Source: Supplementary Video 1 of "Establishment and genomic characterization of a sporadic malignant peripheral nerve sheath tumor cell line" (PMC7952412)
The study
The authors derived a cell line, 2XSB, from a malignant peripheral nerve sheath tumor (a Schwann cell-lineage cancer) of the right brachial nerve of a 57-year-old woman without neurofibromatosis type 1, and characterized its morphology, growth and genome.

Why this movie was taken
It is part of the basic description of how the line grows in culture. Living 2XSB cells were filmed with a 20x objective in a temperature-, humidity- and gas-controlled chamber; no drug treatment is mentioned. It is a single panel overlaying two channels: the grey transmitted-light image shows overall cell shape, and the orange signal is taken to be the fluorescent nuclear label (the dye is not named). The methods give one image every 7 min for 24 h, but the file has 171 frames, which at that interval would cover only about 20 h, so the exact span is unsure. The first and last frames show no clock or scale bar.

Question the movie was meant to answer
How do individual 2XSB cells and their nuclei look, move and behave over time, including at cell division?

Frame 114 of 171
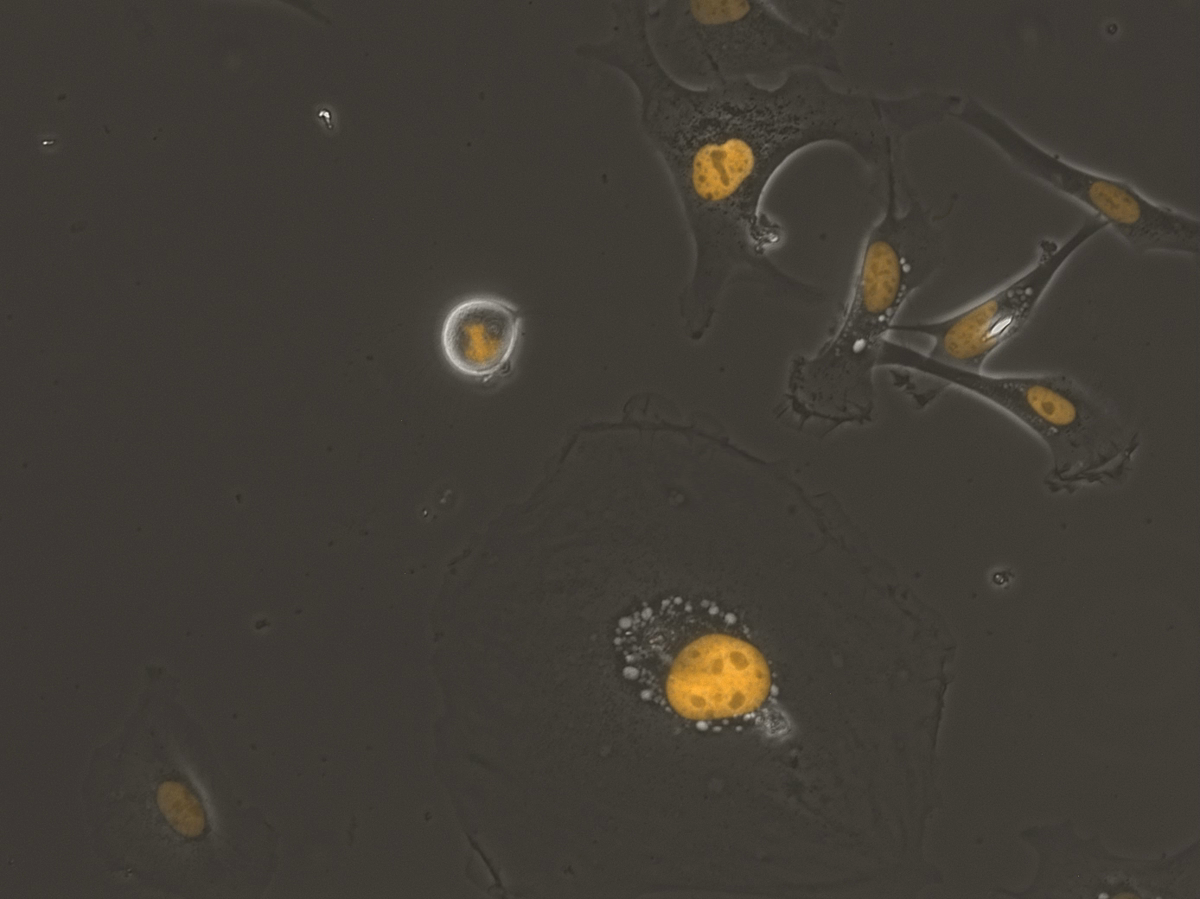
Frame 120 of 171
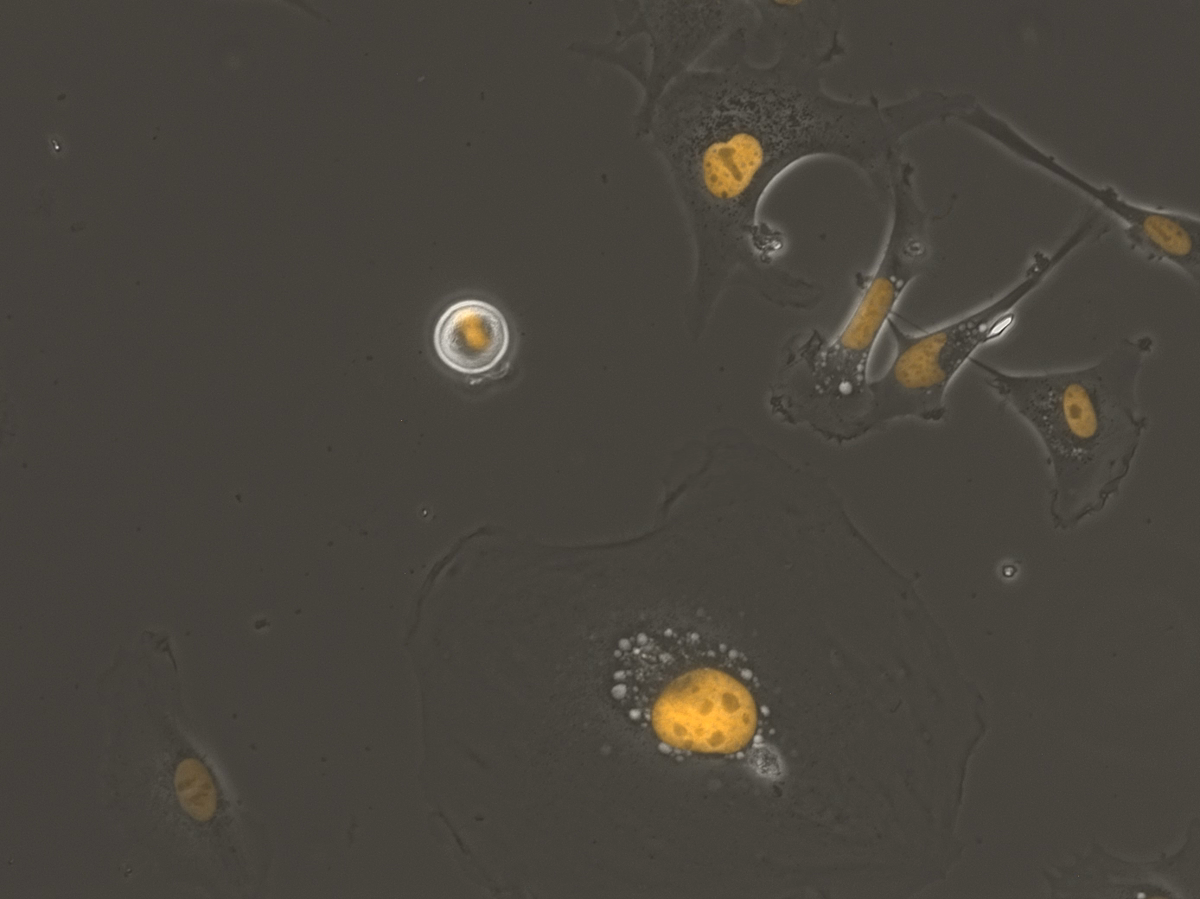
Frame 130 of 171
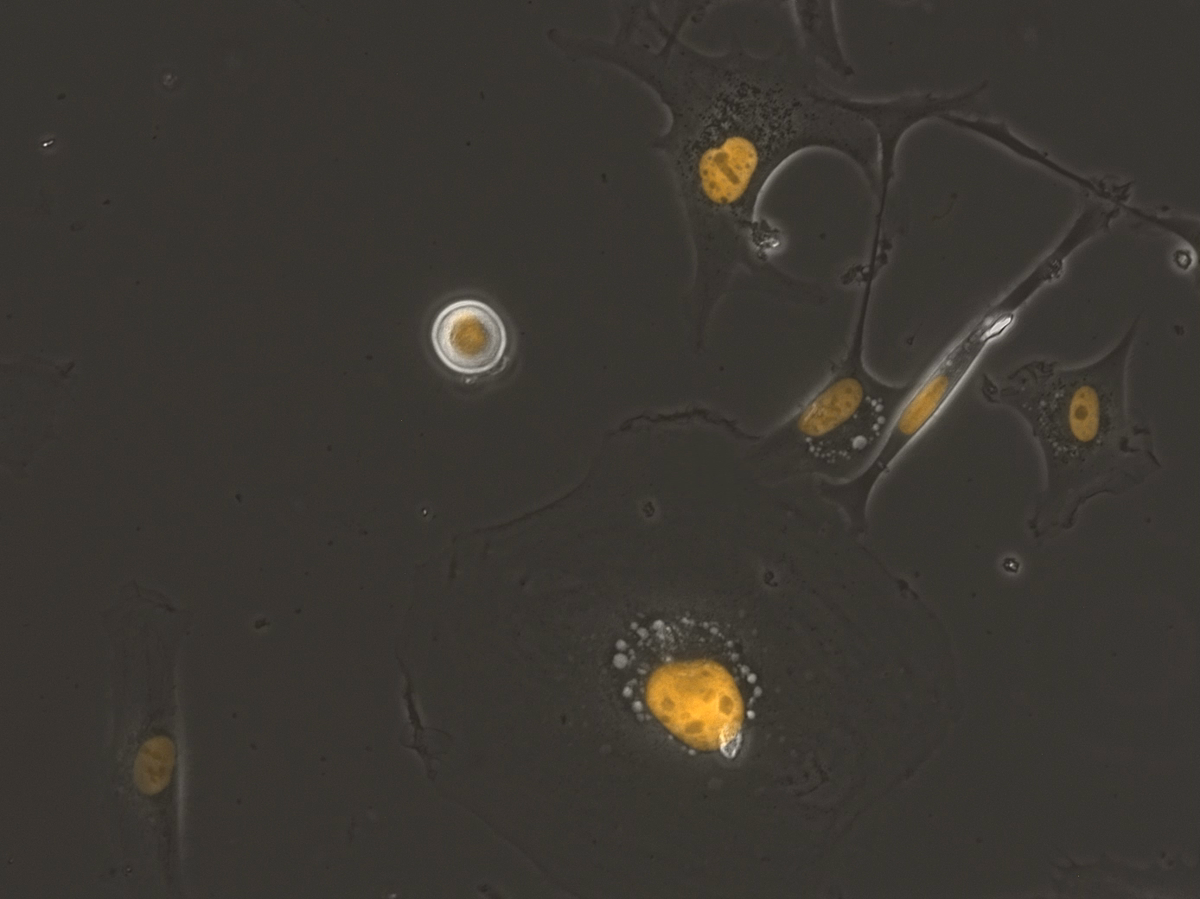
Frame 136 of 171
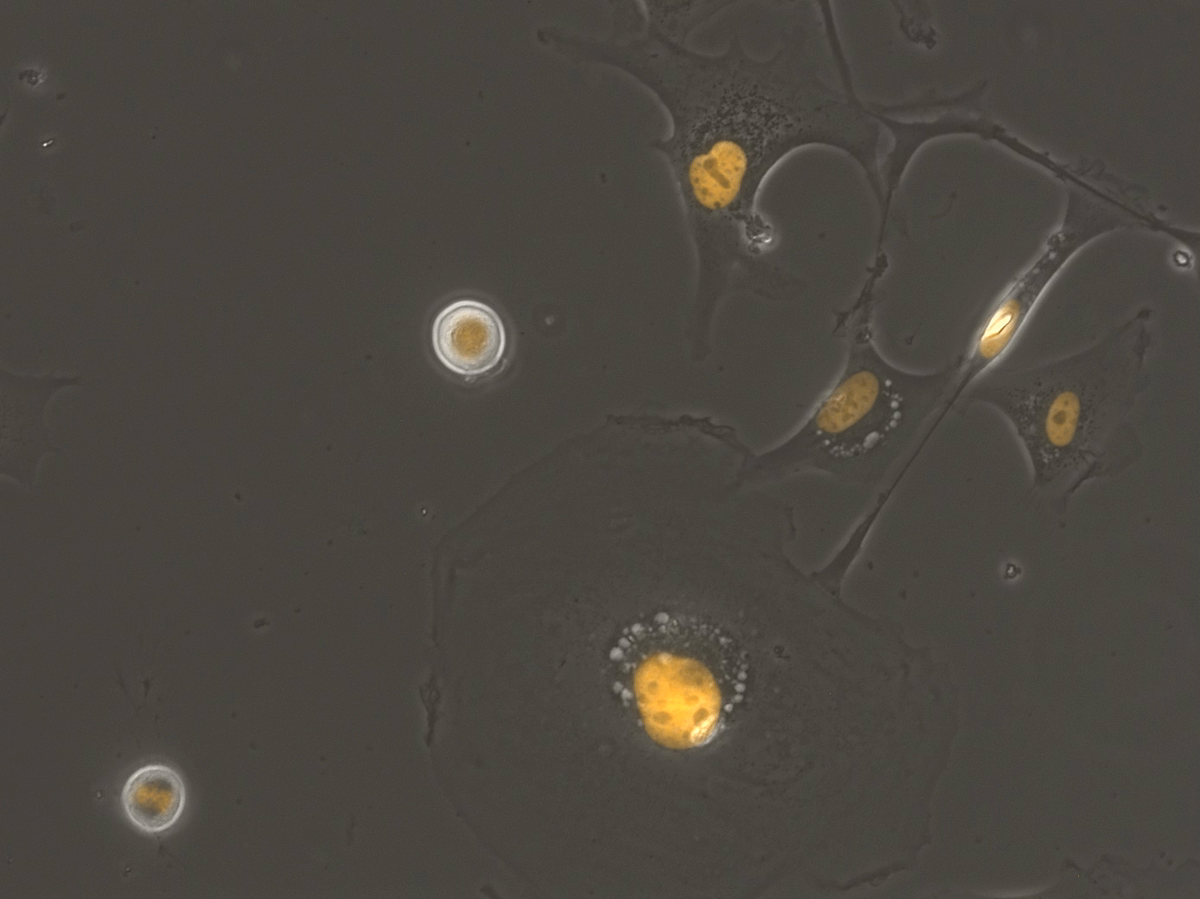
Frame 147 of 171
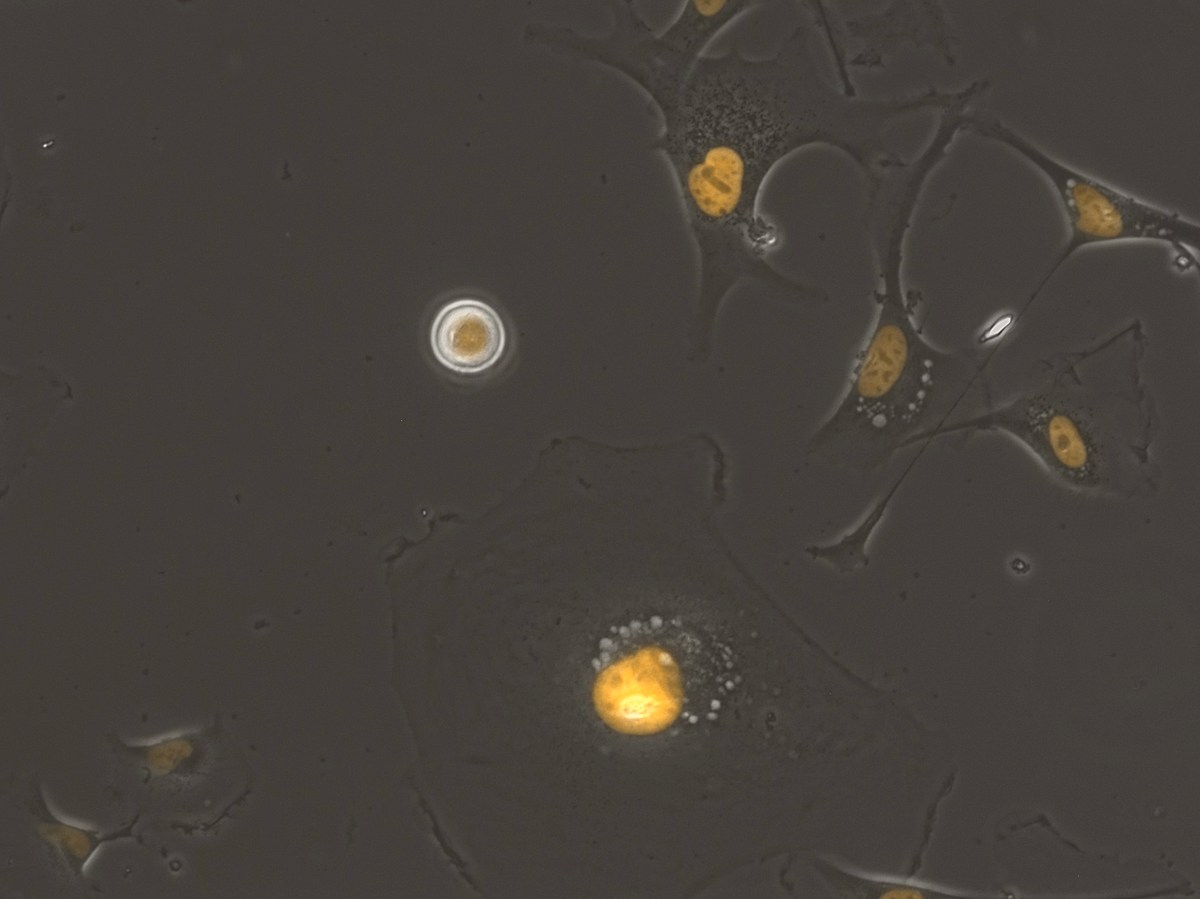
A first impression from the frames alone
A long metaphase-like arrest ends in three unequal chromatin masses and violent blebbing. Seen: the cell rounds, forms a bar-like plate, then a broad disc, and stays spherical for most of the remaining movie. Its chromatin finally splits into two large masses and a small one as the surface breaks into lobes. Another cell rounded and divided promptly meanwhile. Inference: a cell-specific spindle or attachment fault is more likely than a culture-wide block. Loss of sister cohesion during the long hold is a specific option worth adding, because it would scatter chromatids without a normal anaphase trigger. A multipolar spindle or death on exit also fits.

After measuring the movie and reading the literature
One tumor cell stalls, then divides abnormally
One of four cancer cells whose division could be timed stayed rounded in mid-division for about seven hours, while the other three took about an hour or less, and it then split its DNA into two similar halves plus a small piece; the authors already describe this event as one cell dividing into three.

The mechanism could not be tested: no spindle pole, centromere, cyclin B or death marker was filmed, and there is no low-light control. What can be tested is timing and shape, in one affected cell.

Four small-cell divisions could be timed, three here and one in Video 2. One of the four stalled. The central cell condensed its chromatin at frames 112-113 and did not separate it until 169, 57 frames or 6.7 hours at the stated interval. The others took 9, 7 and 4 frames. One neighbor entered division 21 frames later in the same light and finished on time, which speaks against a field-wide block, though it is only one cell.

Three parts of the first reader's picture change. The shift from bar to disc looks more like a plate turning face-on than chromosomes scattering: the long axis and total signal stay stable while the short axis goes from 23 to 40 pixels and back to 26. The return is partial, however, with the short axis mostly near 30 after frame 150, so slight scattering remains possible. The three masses are two similar sets and a piece of about 3-5%. About 9% of signal is lost from 168 to 171, so the piece could be as much as 13%. Similar large masses alone prove little, since a normal neighbor gave 0.83. Finally, the blebbing coincides with cytokinesis, the other main-movie cells lobed too, and a giant cell in Video 3 blebbed violently and then spread. Death is neither shown nor excluded.

The best reading, at about even odds, is a metaphase-type delay followed by a mainly two-way exit with a small missegregated group in a third lobe. An uneven tripolar spindle is next; measured tripolar daughters elsewhere held 18-46% of the DNA. Cohesion fatigue is known after long arrest and can end in two or three masses, but visible scattering is missing. Light may contribute. The NUMA1 frameshift fits spindle trouble, but three of three other timed cells of the line divided promptly.

The source paper points to this very cell at 00:58-01:25 as dividing into three, suggestive of abnormal cytokinesis. Figures 2 and 5, Figure S2 and the supplement text add no timing. The movie supports three lobes but ends before three cells are established. Long drug-free metaphases with multi-way exit were published in 2008, with holds up to 220 minutes. What remains new is one measured duration and approximate DNA shares. Interest is low.

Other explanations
1. Uneven tripolar spindle (about 0.2). For: three lobes, Y-like figure at 113, authors' 'three cells'. Against: one straight plate for many frames; the third share is 3-5%, at most about 13% on my upper estimate, versus 18-46% in measured tripolar daughters. Not excluded: no poles are labelled and one lobe may be out of focus.
2. Cohesion fatigue (about 0.15). For: the hold exceeds the 78 +/- 25 min to scattering in control cells of one PMC3149067 experiment, and scattered cells there exit into two or three masses or die; the figure stays broader after 150. Against: no obvious scattering; separation is coupled to furrowing. Loss of a few chromatids would be below resolution.
3. Light or dye toxicity as main cause (about 0.1; may contribute). For: light prolongs mitosis, more so later in filming. Against: one cell (C) entered 21 frames later in the same field and divided in 7 frames. One cell is weak evidence; no low-light control exists.
4. Death on exit (compatible with any of these). For: bright granular lobes at 171. Against: orderly masses and furrow; the Video 3 giant cell also blebs and then spreads. Undecidable: the film ends.
5. Floating dead cell or splice (below 0.02): continuous tracking, changing chromatin, no repeated frames.

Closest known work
Nearest: PMC7952412 (source, passages opened), same cell, reported as division into three; left as new are only the measured hold and approximate DNA shares in one cell.
PMC2289843 (opened): spontaneous multipolar mitoses with prolonged metaphase (up to 220 min), configuration switches and unequal DNA. Same: drug-free long hold and multi-way exit. Differs: several cells, labelled poles and centromeres, shorter holds, larger third shares.
PMC3149067 (opened): induced metaphase arrest causes scattering by partial cohesion loss, with later exit into two or three masses or death. Differs: arrest induced, scattering visible.
PMC2686716 (opened): NuMA knockdown prolongs prometaphase.
PMC10620154 (opened): light prolongs mitosis.
PMC13325660 (passages searched, nothing on timing found): spontaneous multipolar mitosis.
PMC2719800 (abstract only): multipolar anaphases are rare although multipolar early spindles are common.

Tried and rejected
Repeated or spliced frames and brightness jumps: do not explain it. Separate chromatin during the hold, at low display range: none seen, while the same display shows the small mass at 169-171. Second prolonged small-cell hold in Videos 2 and 3: none convincing; the round cell in Video 2 at 128-146 shows no plate and settles; the persistent round body in Video 3 shows no clear plate. High DNA load as the cause: B plate about 83k, A about 180k, C about 56k, so load alone does not predict delay. Equality of the two large masses as proof of bipolarity: rejected as weak. The 'B interphase' values in a check came from a misplaced box and the Video 2 values there include a neighboring nucleus; both discarded. Could not be run: pole, centromere, cyclin B or caspase labels, low-light control, later frames.

